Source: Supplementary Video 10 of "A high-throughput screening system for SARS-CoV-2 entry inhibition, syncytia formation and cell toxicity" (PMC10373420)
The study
The authors build a human cervical cancer cell line (SiHa) for image-based drug testing and expose it to a replication-competent vesicular stomatitis virus that carries the SARS-CoV-2 Spike protein and an EGFP reporter. They test natural products for effects on infection, cell fusion and toxicity.

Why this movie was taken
It is one of a set filming untreated and compound-treated cells. Here the virus was pre-incubated for 1 h with acetoxycycloheximide, a derivative of the translation inhibitor cycloheximide, then put on the cells for 1 h before fresh medium. Four panels: top left, ACE2-Cerulean (blue, the virus receptor, at the membrane); top right, EGFP (green, reports infection); bottom left, H2B-mCherry (red, nuclei; condensation or fragmentation marks toxicity); bottom right, overlay. Confocal, one frame per hour for about 21 h; filming began about 4 h post-infection, so add about 4 h to the printed clock. Scale bar 50 µm.

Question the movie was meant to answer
With this compound, do cells become infected, do they fuse into multinucleate cells, and if so when?

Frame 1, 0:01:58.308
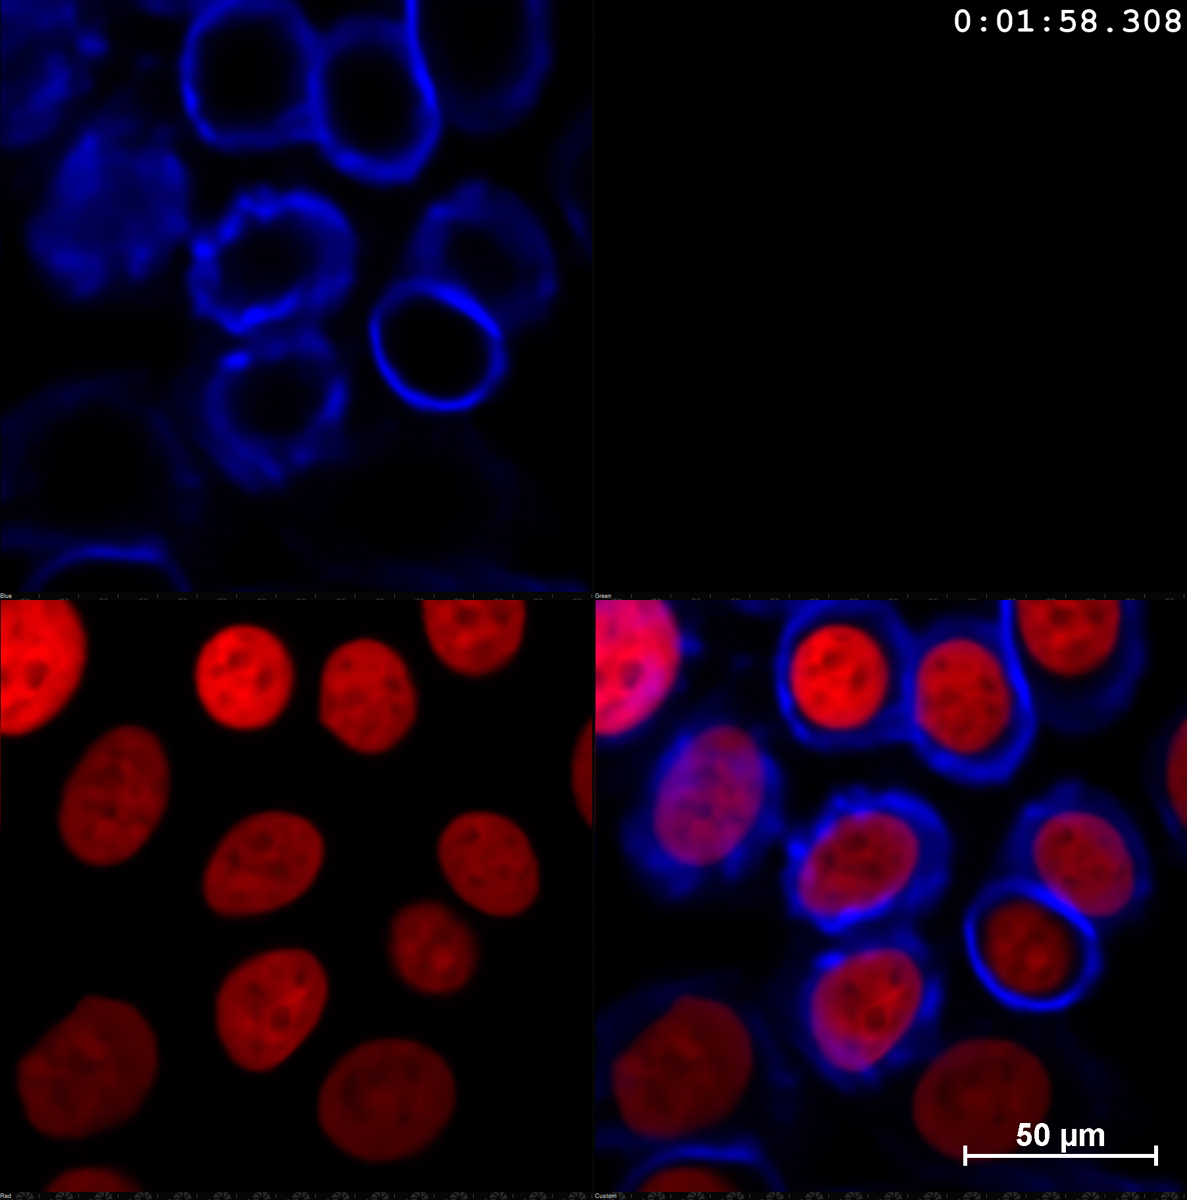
These SiHa cells pair the virus's entry route with a readout of its success: ACE2-Cerulean marks the receptor, H2B-mCherry marks chromatin, and EGFP appears only once viral genes are expressed. In the normal course, Spike binds ACE2, and its activation by host proteases lets the virus fuse with a cell membrane. The viral polymerase then transcribes the genome, and host ribosomes make EGFP and new Spike. Spike reaching the cell surface can engage ACE2 on a neighbour and merge the two cells into a syncytium. Cycloheximide-type drugs stall ribosomal elongation, so acetoxycycloheximide should act after entry, which means that absent EGFP would not by itself prove that entry was blocked.

At about 4 h post-infection, the cells remain separate and show no detectable viral expression. EGFP is dark, which could equally reflect the drug or simply an early time. ACE2 outlines individual cells, strongly in some and barely in the large cells with dim nuclei, so receptor supply varies; where it spreads over a nucleus, the optical section probably grazes the membrane. Each cell whose border can be traced holds one nucleus, even where neighbours touch. The chromatin looks interphase, with smooth outlines and dark, probably nucleolar gaps, and no condensation or fragmentation signals toxicity yet.

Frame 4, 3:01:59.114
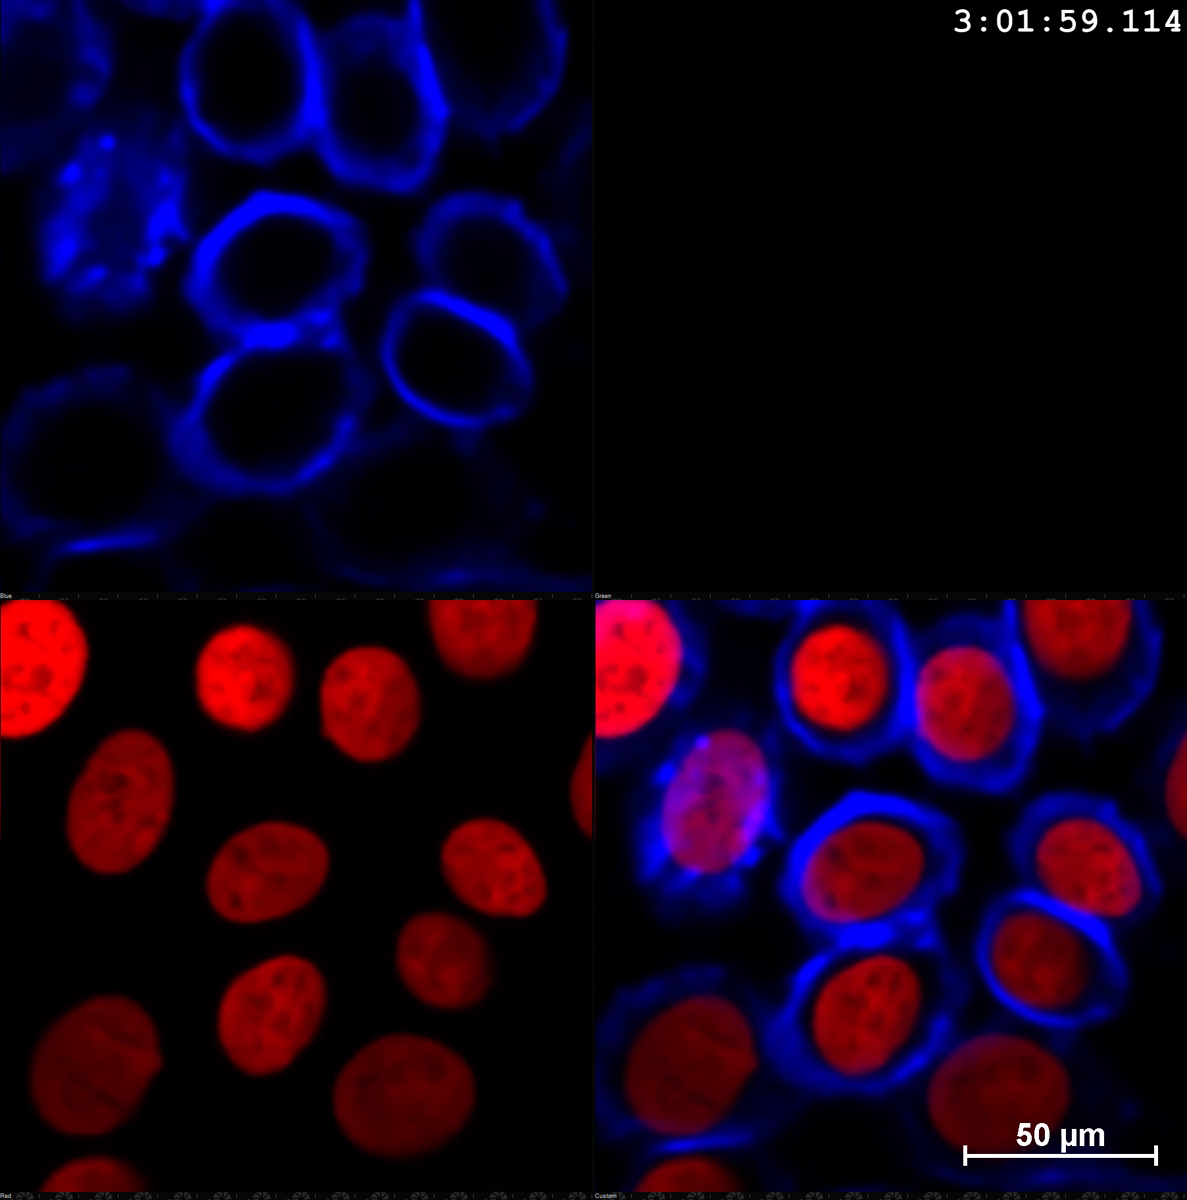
Viral gene expression remains undetectable at about 7 h post-infection: EGFP is dark in every cell. This does not yet point to inhibition. In an untreated field of the same series EGFP is itself only just detectable at this clock, so blocked translation, failed entry, slow infection and simple earliness all remain possible. It is also unstated whether the fresh medium contained drug, and cycloheximide-type inhibition can reverse on washout.

The cells are still living, mobile individuals. The two central neighbours smooth their ruffled ACE2 borders and press together, and the lower one occupies a broader outline, probably by spreading, although a shift in optical section could contribute. ACE2 still marks their boundary and each keeps its own nucleus, so this is contact, not fusion. The receptor's persistence need not mean ongoing synthesis, since existing membrane protein can last for hours. Chromatin stays uncondensed; faint creases in one large, dim nucleus probably reflect envelope folding, not fragmentation.

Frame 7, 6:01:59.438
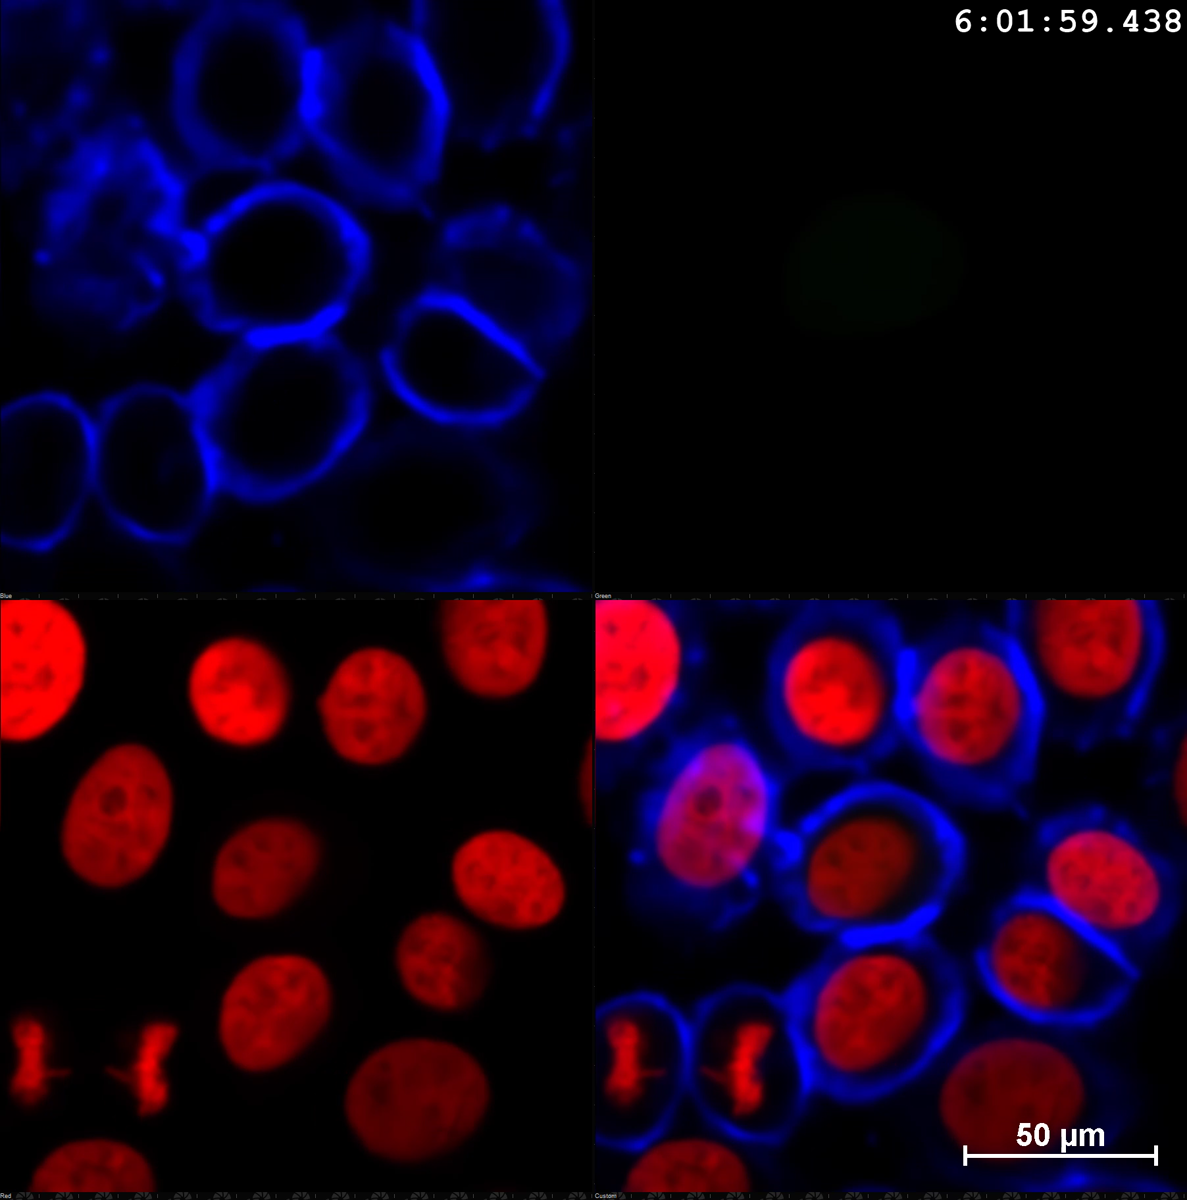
One cell has begun expressing viral genes by about 10 h post-infection. A very faint EGFP haze fills the upper of the two central neighbours, nucleus included, as expected for a small diffusible protein. Entry, viral transcription and translation have therefore all succeeded there, so any translation block is incomplete or has worn off. The cell has not fused: ACE2 still separates it from the cell below, and each holds one nucleus.

The large, dim-nucleus cell at the lower left has divided its chromosomes. Its nucleus was deeply cleft an hour ago; now two condensed H2B plates lie apart, each inside its own ACE2 outline, so this is late mitosis, not toxicity or a syncytium. The earlier creases may thus have been premitotic infolding. Thin chromatin strands trail from each plate toward its sister, probably lagging arms. Mitotic entry normally needs newly made cyclin B, though a late-G2 cell may already have had enough.

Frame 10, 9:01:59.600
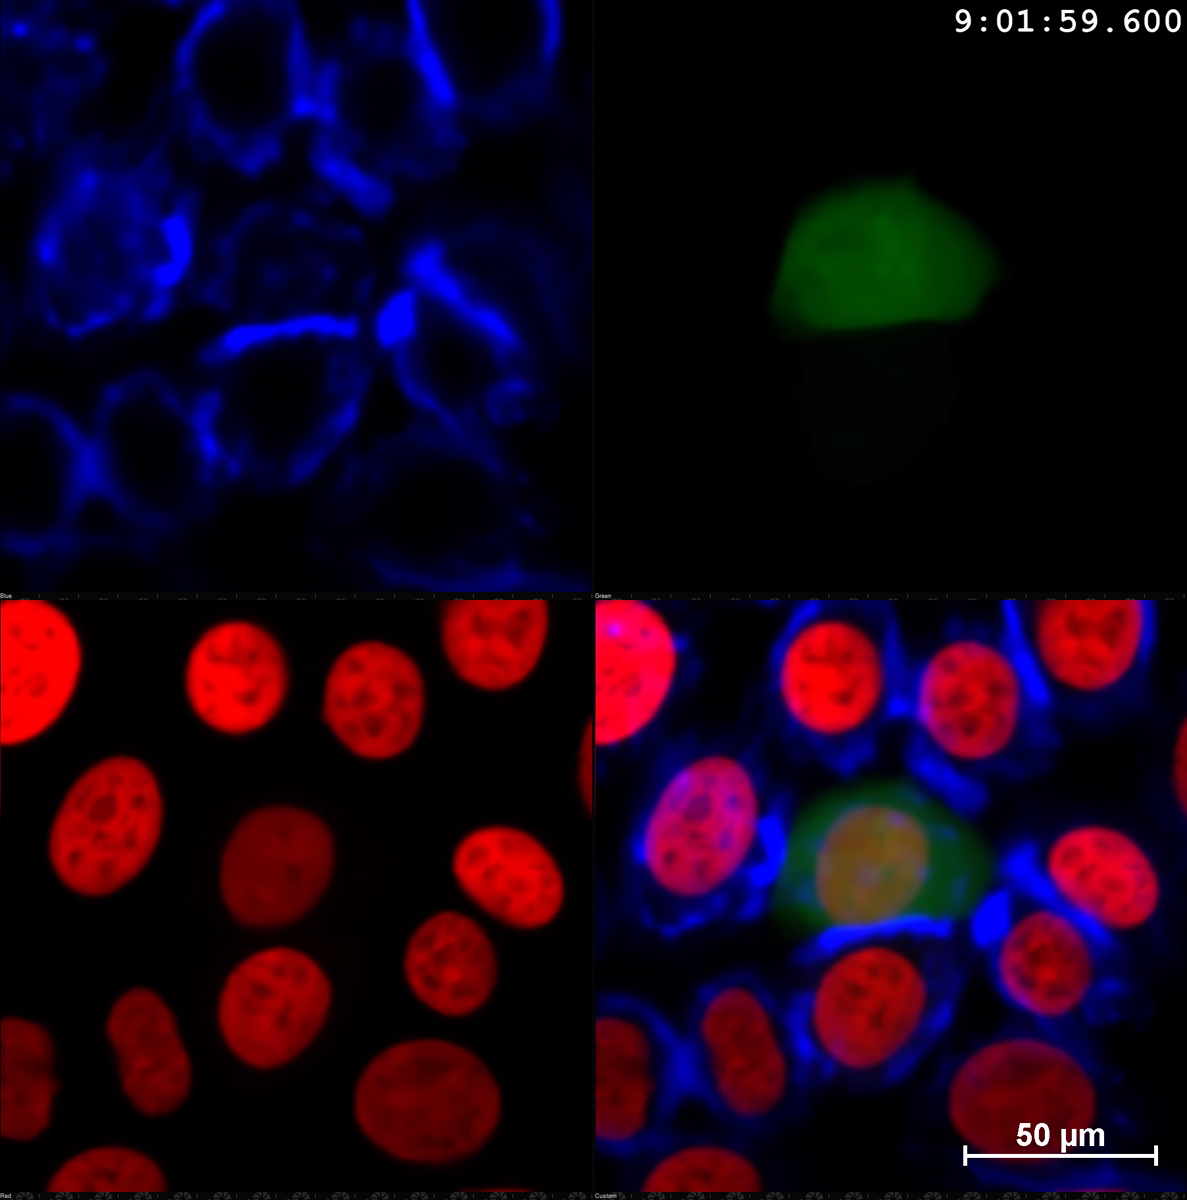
The infected cell is now making viral protein at a rising rate, and it is probably displaying Spike. Its EGFP climbs every hour to about 13 h post-infection, so translation is clearly working there. Over the same hours its own ACE2 rim fades to faint inner puncta, while ACE2 in the surrounding cells concentrates at the faces turned toward it, as a thick band on the lower neighbour and patches on the flanking ones. Spike binding ACE2 across the contact would trap receptor this way. Spike-driven internalisation, or viral shutoff of host synthesis, could explain the cell's own loss.

The cells remain unfused: EGFP stops sharply at the ACE2 band, whereas an open pore would soon let it equilibrate. The lower neighbour's very faint EGFP therefore more likely reflects its own early infection, though a tiny leak is possible.

The infected nucleus is dimmer and smoother, but not fragmented. The mitotic daughters have decondensed their chromatin into two separate nuclei, so that division has moved past chromosome segregation without visible toxicity.

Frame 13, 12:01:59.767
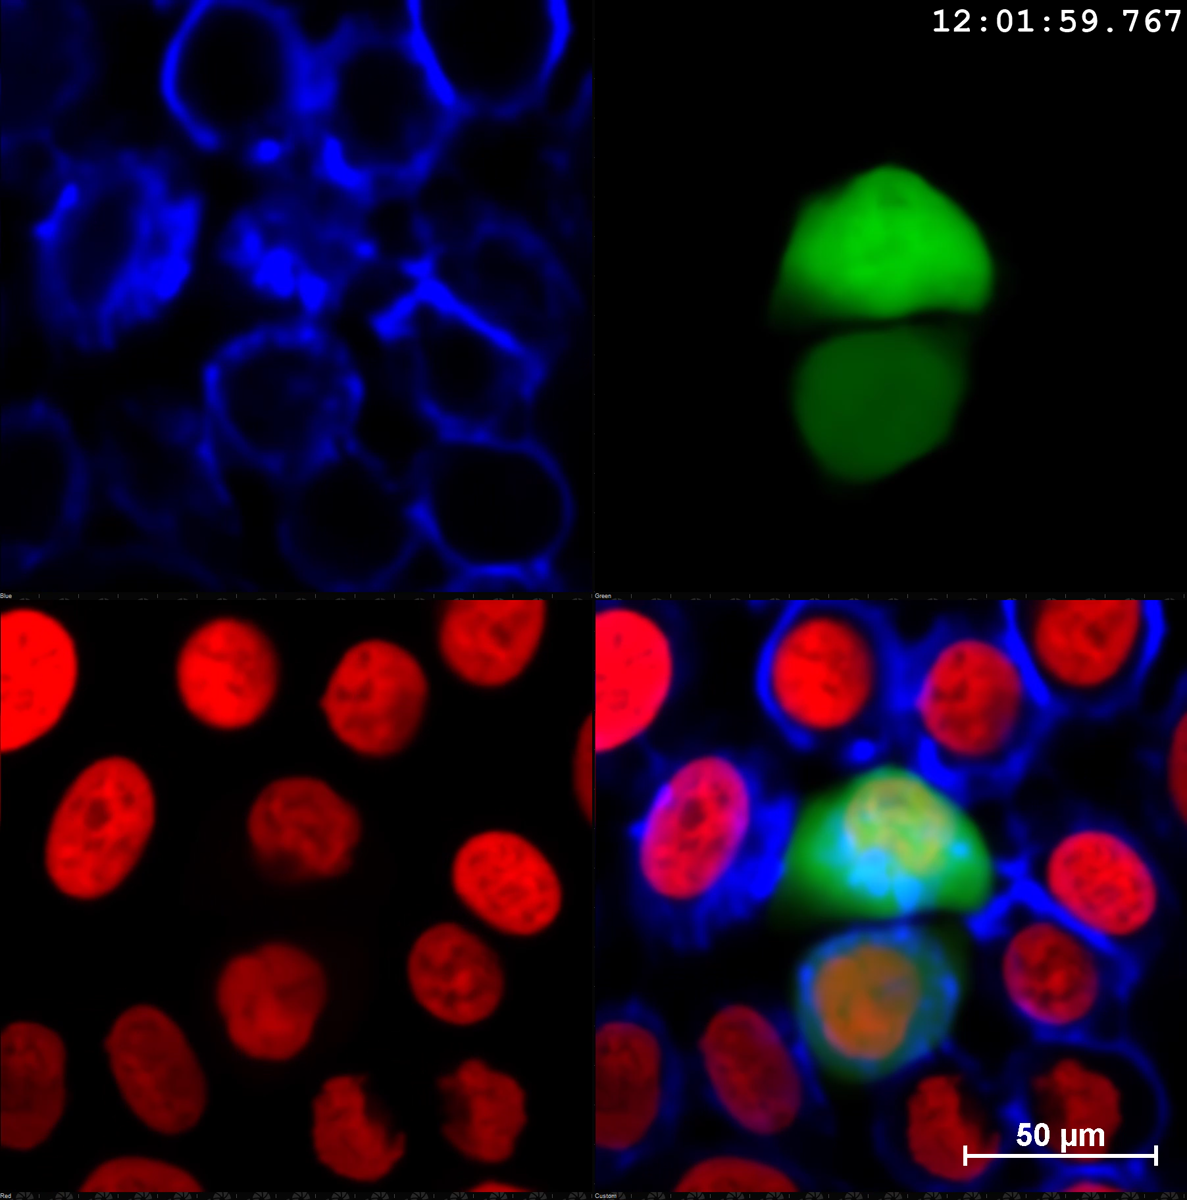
The lower neighbour is now clearly infected in its own right, and the pair still has not fused by about 16 h post-infection. Its EGFP climbs steadily and now matches the level the upper cell had about 3 h earlier, while the upper cell keeps brightening. A dark gap also parts them, which weakens the leak idea. Delayed first-round infection or spread from the upper cell could explain the lag.

The ACE2 band between them shrinks to a narrow bridge, then disappears as coarse ACE2 clumps build up inside the upper cell beside its indented, displaced nucleus. Spike-bearing membrane may be pulling in the neighbour's receptor, although the upper cell's own ACE2 could be collecting in endosomes or Golgi. The lower nucleus shows fainter nucleolar gaps and a crease in this section; the start of indentation or a tilt could explain that as readily as viral shutoff. Neither nucleus fragments.

The uninfected large, dim-nucleus cell nearby condenses its chromatin and within an hour shows two ragged chromosome masses in separate ACE2 outlines. This second division argues further against a lasting translation block.

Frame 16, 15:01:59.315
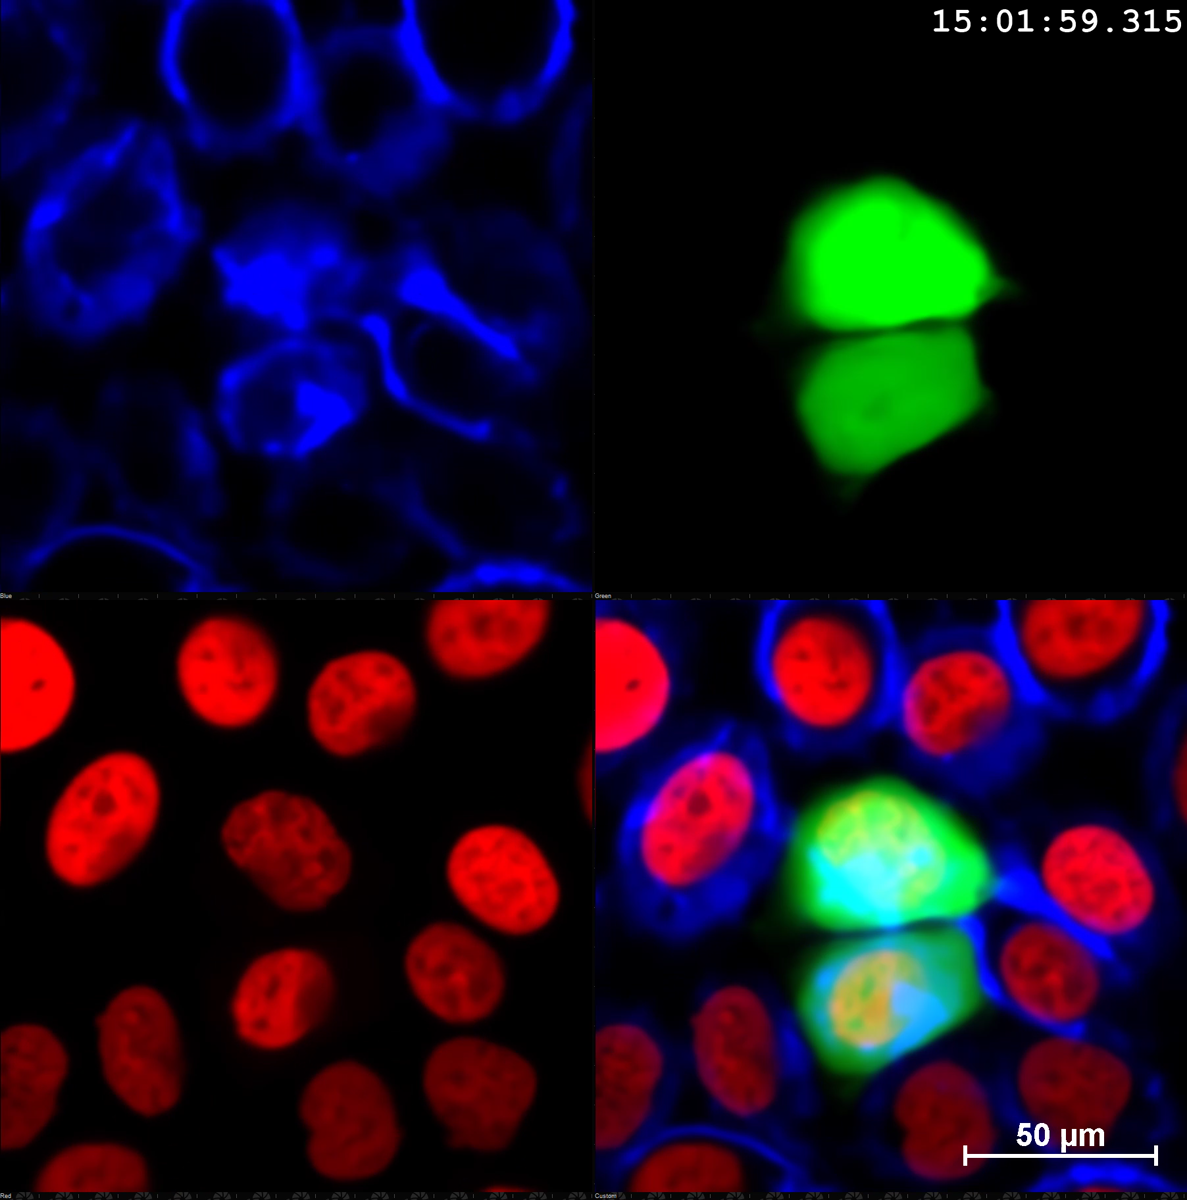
The infected pair is now deep in viral protein production, and by about 19 h post-infection the lower cell repeats what its upper neighbour did earlier. EGFP keeps rising in both, and in the lower cell ACE2 gathers into a compact mass that indents and displaces the nucleus. The upper cell's clumps merge into a similar juxtanuclear cluster. This repetition at an interval suggests that each cell traps its own receptor, probably as new Spike binds ACE2 in the secretory pathway or endosomes. In other cells, Spike and ACE2 made together meet inside the cell and ACE2 is sent to lysosomes [PMC10816870]. Uptake from the neighbour remains possible for the upper cell, into whose edge the contact band had moved.

Fusion is still absent: a dark gap separates the unequal EGFP levels. The right-hand neighbours thicken ACE2 where they face the pair, suggesting Spike contact, and the upper cell extends a fine process there, yet they remain EGFP-negative.

The lower nucleus presents a section about a fifth smaller than at 16 h, bright on one side and dim beside the ACE2 mass. The mass is probably pressing it partly out of the focal plane; it is unfragmented. The upper nucleus is becoming coarser in chromatin texture, perhaps an effect of infection. The second mitosis has yielded two separate interphase nuclei.

